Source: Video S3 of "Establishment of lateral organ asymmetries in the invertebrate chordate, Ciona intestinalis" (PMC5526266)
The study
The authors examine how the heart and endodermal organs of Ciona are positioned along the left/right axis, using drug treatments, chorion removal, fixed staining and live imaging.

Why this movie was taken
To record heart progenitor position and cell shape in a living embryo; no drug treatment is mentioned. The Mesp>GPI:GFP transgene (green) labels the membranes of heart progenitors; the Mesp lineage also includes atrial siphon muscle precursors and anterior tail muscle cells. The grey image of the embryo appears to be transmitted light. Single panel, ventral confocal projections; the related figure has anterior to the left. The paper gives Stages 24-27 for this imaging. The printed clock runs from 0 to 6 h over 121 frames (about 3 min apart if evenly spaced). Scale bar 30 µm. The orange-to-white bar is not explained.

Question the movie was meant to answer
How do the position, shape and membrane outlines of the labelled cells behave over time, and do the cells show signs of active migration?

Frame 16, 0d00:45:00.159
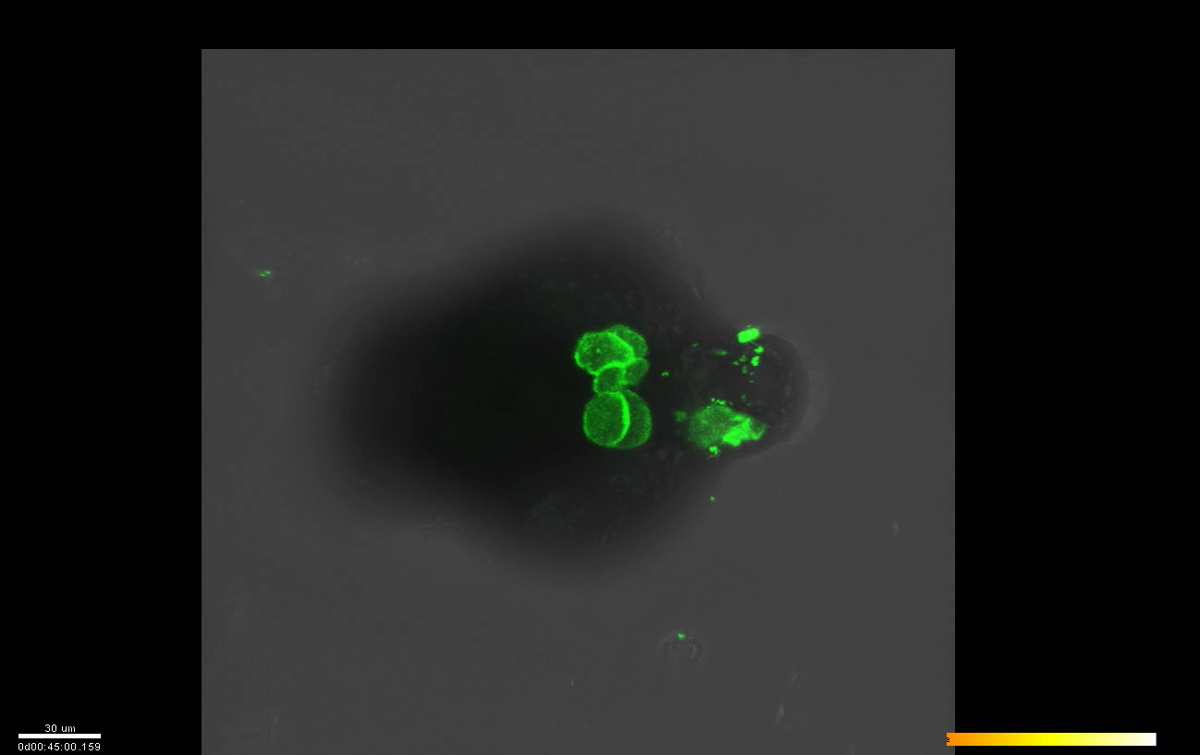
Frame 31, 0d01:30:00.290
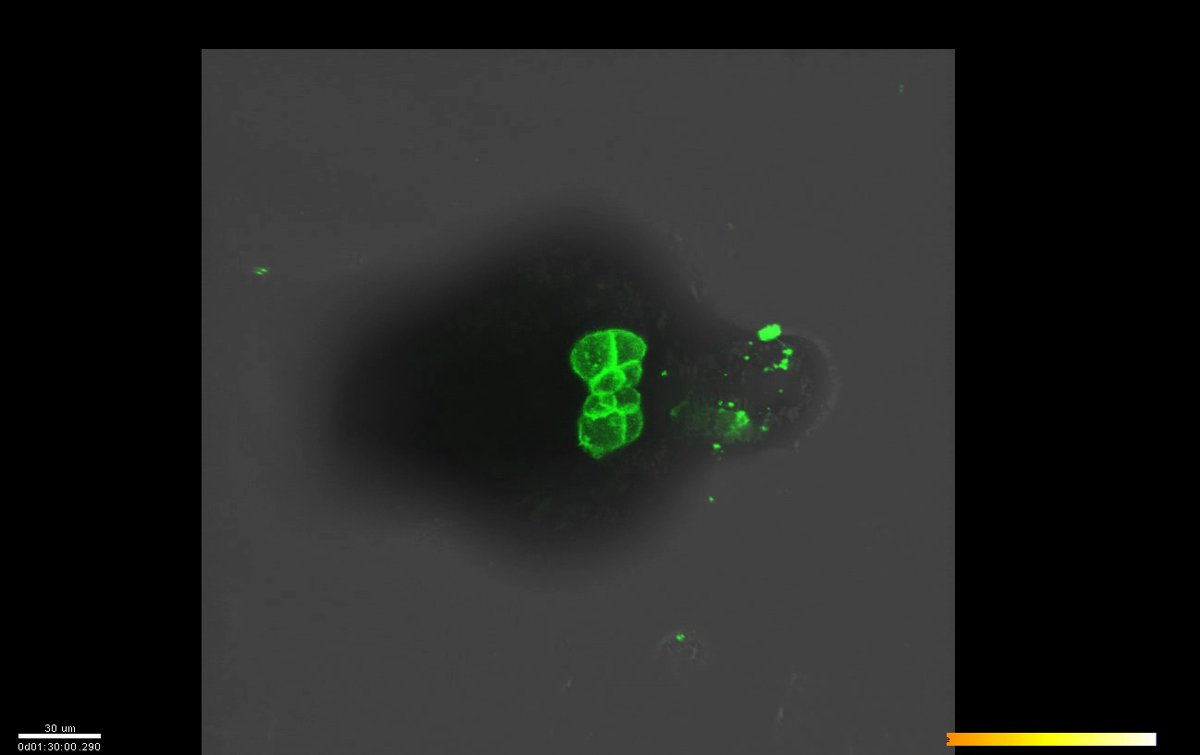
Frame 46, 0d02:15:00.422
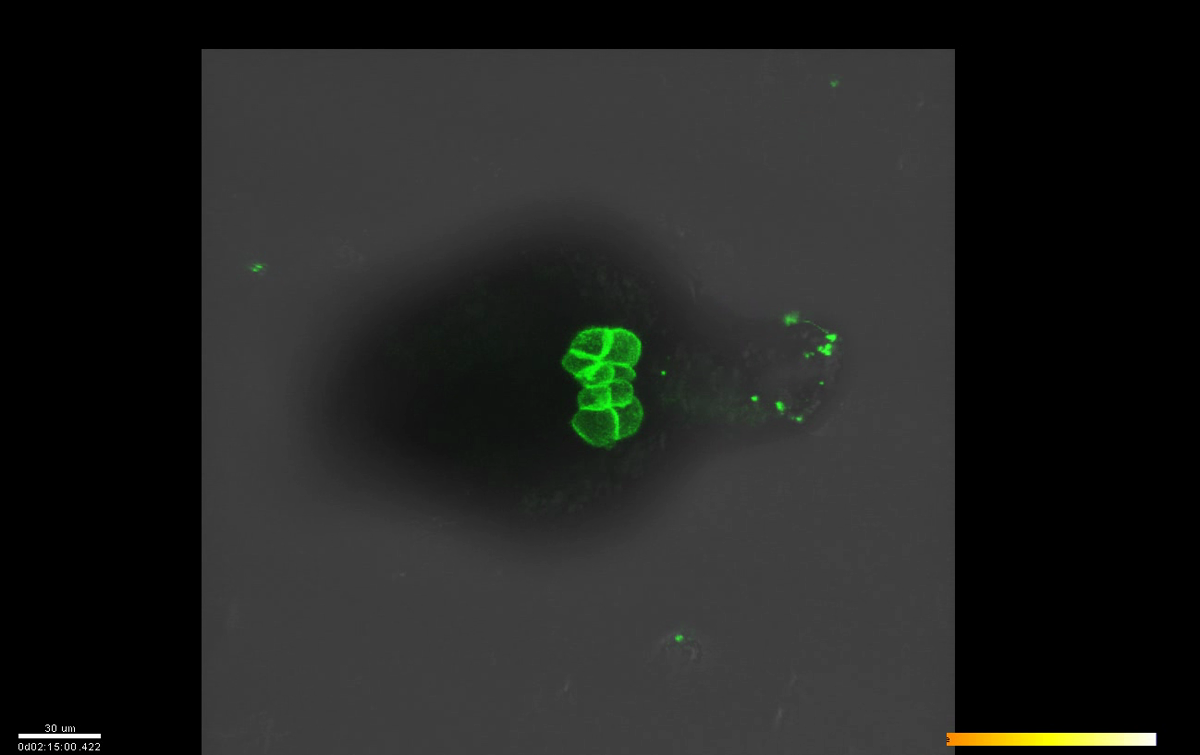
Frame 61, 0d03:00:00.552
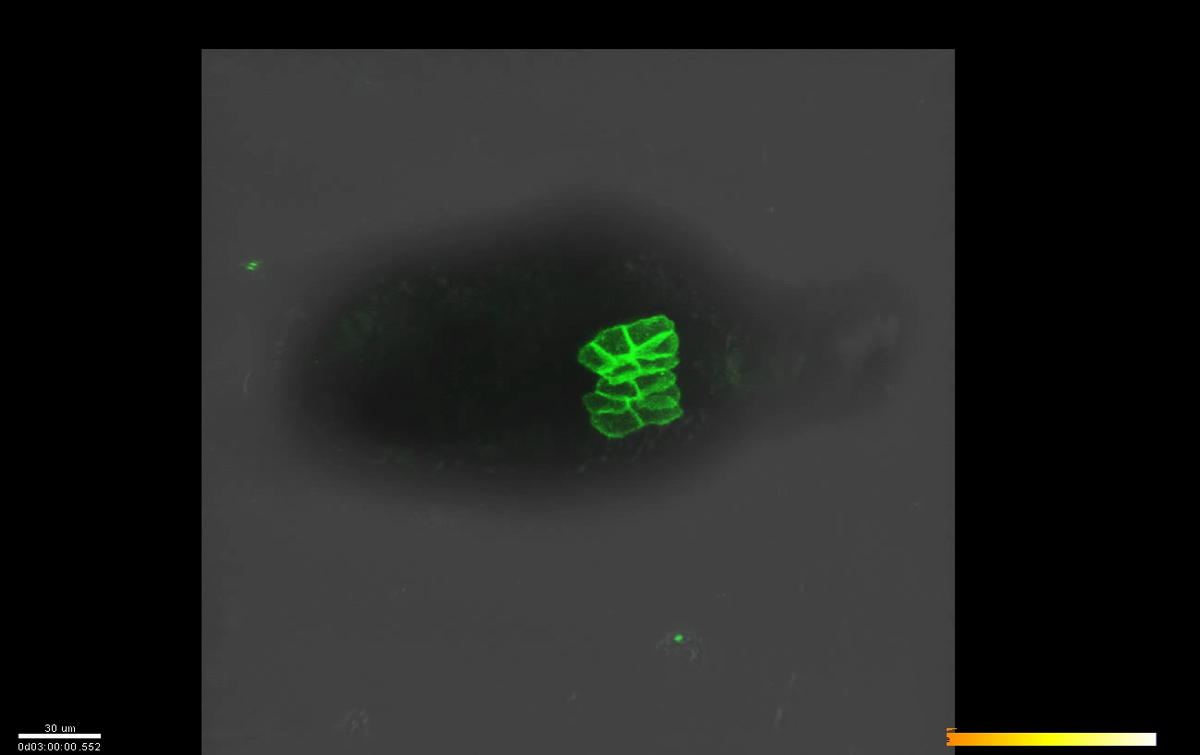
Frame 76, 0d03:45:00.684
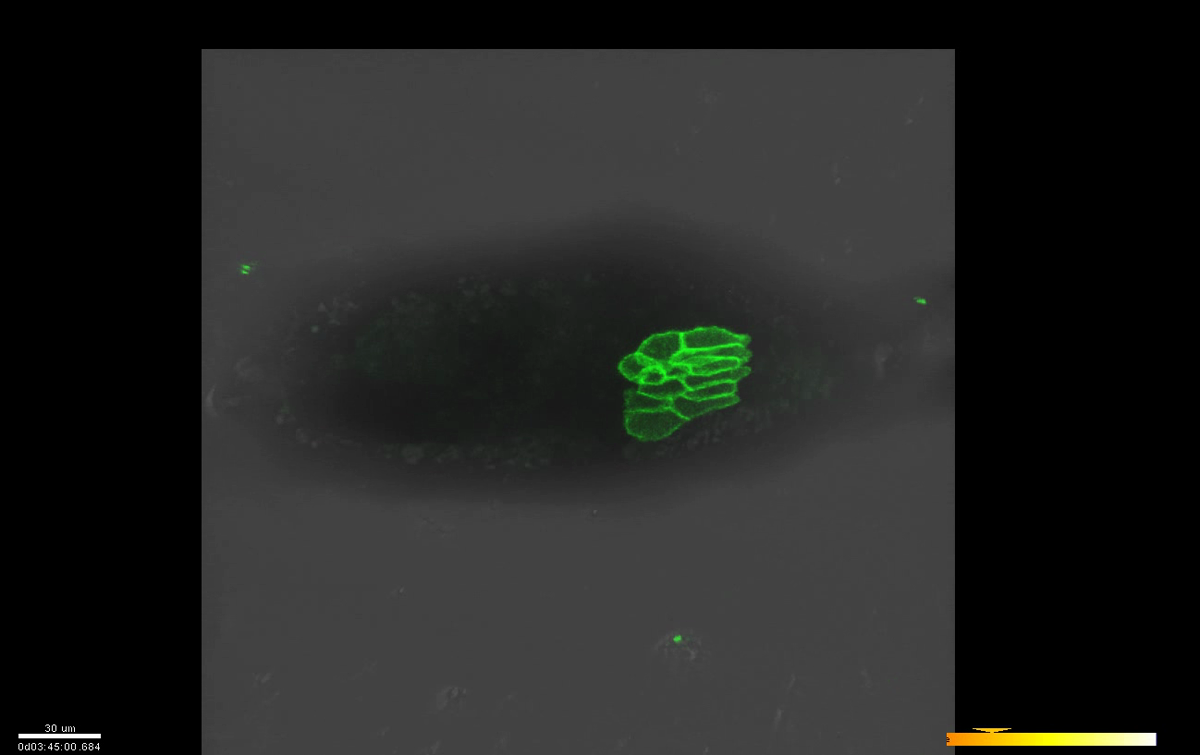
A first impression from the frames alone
Cell-cycle length appears to rise stepwise from lateral to medial cells. Birth-to-division intervals built from my notes group by position. Lateral cells, from second to third division: about 144 (left anterior), 147 (right anterior), 141 (left posterior) and 144-147 min (right posterior). Left second-born inner cells: about 168 and probably 177 min. First-born medial cells: about 192, 189, 195 and probably 210 min. The spread within a class is smaller than the gap between classes. Published lineage work places siphon muscle laterally and heart medially, so each prospective fate may run its own cycle timer, or smaller daughters may need longer to grow. The notes treat only left/right and front/back order, not this grading. The late medial and right-side times are the least certain, and GPI:GFP does not show fate.

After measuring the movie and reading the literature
Inner future-heart cells divide later than sisters
In three living sea-squirt embryos, small inner cells at the positions of future heart cells waited longer to divide than their larger outer sisters in all 16 sister pairs that could be timed, but a neat three-step grading of waiting times is less certain and the cause is untested.

Cause cannot be tested on these files: there is no fate marker, cell volume or perturbation, and frames were read once by eye. What can be tested is timing.

The labelled cells begin as two large progenitors per side. Each divides into a small medial and a large lateral cell; the lateral cell repeats this. By position these match the published first heart precursor, second heart precursor and siphon-muscle founder.

On a verified 3-minute clock, lateral founders took 141-147 min from birth to division, second-born inner cells 171-186 and first-born medial cells 192-210 (four each). The first reader's numbers are largely right, with two qualifications. The last step is only 6 min, and reading errors of one frame break the three-class separation in 27% of draws. The comparison also mixes generations: the lateral lineage's previous cycle took only 90-105 min, so 'lateral' has no single timer.

The comparison that holds is between sisters. The medial sister was slower in 16 of 16 timed pairs from three embryos. After the first division the delay was 87-126 min (8 of 8 pairs, two embryos); after the second, 24-48 min (8 of 8, three embryos). Four of these pairs rest on less certain identities; 12 of 12 remain without them. Four inner cells could not be timed.

The finer step is weaker. First-born medial cells were slower than inner cells in 6 of 6 same-position comparisons, but their ranges overlap in S2 (180-231 against 183). In S4 one lateral founder (176) nearly equals an inner cell of the other side (180).

Size and prospective fate are confounded. Medial cells are smaller than their sisters in 8 of 8 main-movie pairs, and projected area correlates with interval (rho -0.69). Yet within inner cells the larger ones were slower, and similar-sized cells of different class differed by about 90 min. Published ERK activity is lateral only, an equally untested candidate. General slowing explains the lengthening lateral cycle, not differences between cells born together.

The source paper used these movies for position and protrusions; the passages searched, Fig. 4 and the supplement give no division times. The nearest paper opened, PMC5809146, places lateral division at 15.5-16 hpf and the first heart precursors' at about 18 hpf; PMC3849182's counts at 20 hpf imply founders divide before inner cells. What remains new is the live, per-cell size of the delay: real, modest, and better stated as a sister rule than a three-step gradient.

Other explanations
1. Daughter size sets the interval. For: medial daughter smaller in 8 of 8 MAIN pairs; area vs interval rho -0.69 (12 later cells), -0.72 (all at frame 60), -0.62 (all 16 cells); within STVC the smaller cells were slower. Against: within SHP larger cells were slower (64, 77, 89, 89 um2 = 171, 174, 183, 186 min); within ASMF and FHP no inverse trend; STVCs of 72 and 82 um2 took 105 and 99 min while FHPs of 66 and 83 um2 took 192 and 195. Projected area is not volume and posterior cells lie partly behind others. About 45% that size contributes.
2. Fate or MAPK state sets the interval. For: ERK activity is on in STVC and ASMF and off in FHP and SHP (PMC5809146). Against: not tested here; MEK inhibition did not alter STVC divisions there (division pattern, not cycle length). About 40%; compatible with rival 1.
3. General slowing with developmental time, temperature or phototoxicity. For: lateral cycles lengthen from 98 to 144 min, and S4 is slower overall. Against: sisters born together still differ in 16 of 16 pairs. It explains between-generation change only. Under 10% as main cause.
4. Wrong lineage links or missed septa. For: crowded projection after frame 105, S2 left medial pair and S4 SHPs uncertain. Against: ASMF and most FHP septa are clear and the sign repeats. About 5% for medial vs lateral; about 35% that FHP vs SHP is affected.
5. Clock, display or spliced-frame artefact: no sign of it.

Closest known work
Nearest: PMC5809146 (passages opened). Same: small medial FHP/SHP and large lateral STVC/ASMF; STVC mitosis mostly 15.5-16 hpf; 'at 18 hpf, the FHPs start dividing or have divided'; four ASMPs per side by 20 hpf. The FHP-after-STVC order is therefore already in print. Differs: fixed embryos, no single-cell intervals, no SHP division time or rule by fate in the passages read.
PMC3849182 (passages opened). Most control 20 hpf halves (28/34) have 4 COE+ and 6 COE- cells; by my counting this fits divided ASMFs (4), divided FHPs (4) and undivided SHPs (2), so ASMF-before-SHP is implied. Differs: used for fate, not timing.
PMC12705688 (passages opened): cell-cycle phases timed in the TVC mother (7 h interphase), not the daughters.
PMC4356046 (passages opened): Molgula, TVC about 6 and STVC about 7.5 hpf at 24C; no daughter-specific cycles found.
PMC10219245 (passages opened): same lineage scheme, no intervals.
PMC5319837 (abstract only): asynchronous divisions in early ascidian embryos; different cells and stage.
Left as new: live per-cell intervals and the sister-by-sister size of the delay.

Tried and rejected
Automatic seeded watershed leaked across faint membranes; replaced by hand polygons on enlarged frames. Clock jumps and repeated frames checked, none found. Left SHPs in S2 and two SHPs in S4 could not be timed; FHP births in S4 precede the movie. Three clean classes: rejected as a general statement (6 min gap, overlap in S2, 73% under +-1-frame error). Fixed timer per position: rejected (98 then 144 min in the lateral lineage). Searches 26, 27, 31, 35 and 39 returned no paper on fate-specific cycle length in this lineage; the 2014 Collier/Ebf paper was not in the results, and lineage schematics in other papers could not be viewed as images.

